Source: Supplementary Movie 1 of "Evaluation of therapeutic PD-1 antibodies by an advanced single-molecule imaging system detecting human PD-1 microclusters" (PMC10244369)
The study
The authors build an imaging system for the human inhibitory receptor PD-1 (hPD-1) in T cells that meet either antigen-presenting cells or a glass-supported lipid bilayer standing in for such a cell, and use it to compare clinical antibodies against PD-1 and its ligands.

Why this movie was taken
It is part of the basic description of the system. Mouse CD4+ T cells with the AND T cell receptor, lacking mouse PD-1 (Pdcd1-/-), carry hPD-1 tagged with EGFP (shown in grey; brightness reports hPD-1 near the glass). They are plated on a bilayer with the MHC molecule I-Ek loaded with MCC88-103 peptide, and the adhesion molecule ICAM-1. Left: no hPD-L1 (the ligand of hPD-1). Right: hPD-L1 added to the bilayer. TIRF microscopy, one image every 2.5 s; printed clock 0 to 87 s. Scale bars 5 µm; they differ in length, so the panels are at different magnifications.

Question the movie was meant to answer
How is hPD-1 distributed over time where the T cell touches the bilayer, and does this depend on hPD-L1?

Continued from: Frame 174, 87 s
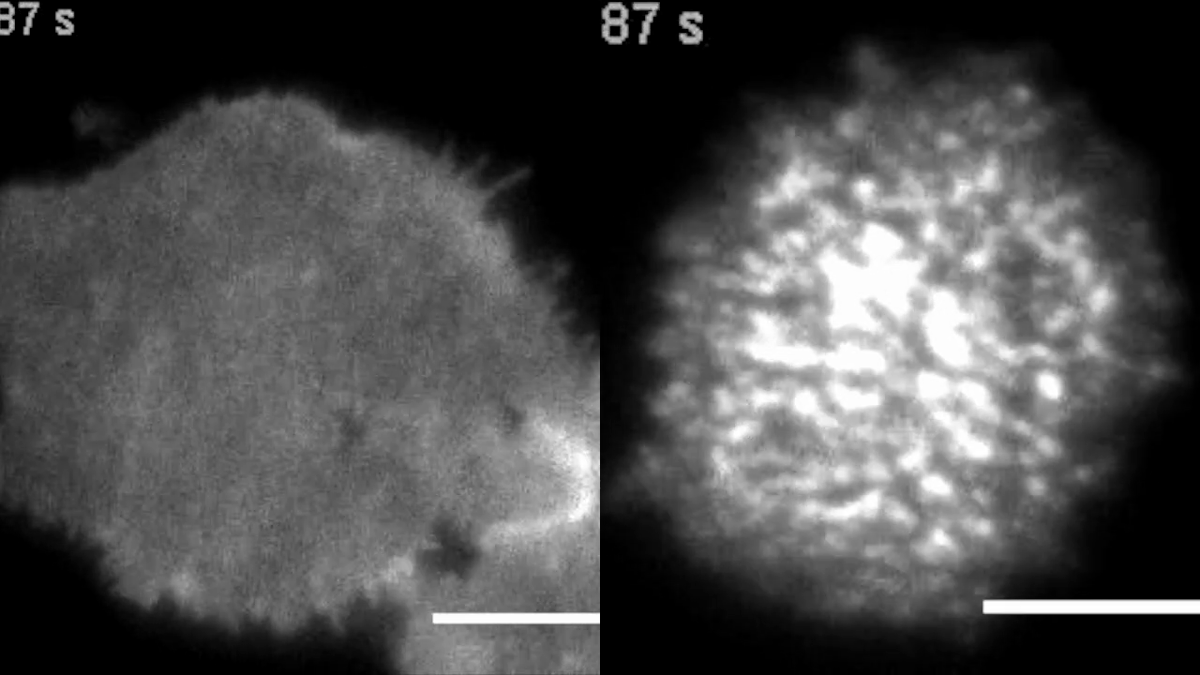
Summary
A T cell reads antigen through its TCR and grips ICAM-1 through LFA-1 while spreading its membrane. Ligand captured by hPD-1 can gather that inhibitory receptor locally. Beyond 99 s the clock loses its leading digit, so the last frame is about 287 s.

With hPD-L1, the cell spread about sevenfold within 5 s, with a few bright hPD-1 spots already present at 0 s and puncta along the advancing edge by 2 s. These became bright, discrete microclusters by 12–27 s. Expansion ended at about 20–25 s, and outer clusters then drifted inward until about 42 s. Drift slowed and stopped by 65–85 s, while clusters fused into marginal arcs, which later split and re-formed. One round central cluster was lost at about 75–80 s and a second by about 150 s. From about 115 s outer clusters drifted inward again, filling the dim middle; it matched the surrounding ring by 187 s and exceeded it by 222 s. From about 267 s an inner chain formed, and part of it condensed near the middle by 287 s.

Without hPD-L1, the cell spread and kept extending and retracting its margin, yet hPD-1 stayed nearly even. Membrane overlap with a neighbour probably caused most of its bright features.

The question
HPD-1 gathers into microclusters across the contact when hPD-L1 is present and stays largely diffuse when it is absent. The movie shows this contrast clearly at 27, 112, 187 and 287 s; at 0 s, clustering is only suggestive. Faint spots without hPD-L1, such as those at 27 s, did not develop into a cluster population. Clusters arise early, grow and fuse, then turn over while slowly moving inward: the innermost quarter of the contact holds about 25% of its hPD-1 signal at 110 s and 37% at 280 s. Mouse PD-1 clusters on similar bilayers also migrated to the centre (PMC8121797), so this may be a central cluster in the making, still incomplete at 287 s.

As a general answer it is partial: one main cell per condition, different magnifications, the brightest clusters saturated, and no label for hPD-L1, TCR or SHP2. Ligand binding, co-clustering and inhibitory signalling are therefore inferred, not seen.

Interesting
1. hPD-1 assemblies are reversible, yet the population moves inward: marginal arcs fuse and fray and central clusters dissolve, while from about 115 s most outer clusters drift inward at roughly 10–20 nm/s. Retrograde actin flow could explain the drift; ligand unbinding, pulling or membrane lifting could explain the losses. I am confident of turnover and drift, not their cause. Imaging labelled hPD-L1 and actin with interference reflection, plus acute actin or myosin inhibition, would separate these.

2. New membrane starts with diffuse hPD-1, then gains puncta: the lobe at 245 s is granular by 250–255 s. Seconds-scale ligand capture could explain this, though improving membrane apposition might contribute. I am moderately sure. Single-receptor tracking, hPD-L1 titration and blocking antibody added during spreading would test it.

3. The cell with hPD-L1 holds a rounder, steadier footprint after spreading, shrinking by about a fifth, whereas the other keeps shifting its lobes. PD-1 signalling might limit protrusion, but I am unsure, because cell variation and the neighbour could explain it. Many isolated cells, with wild-type or signalling-dead hPD-1, would tell.

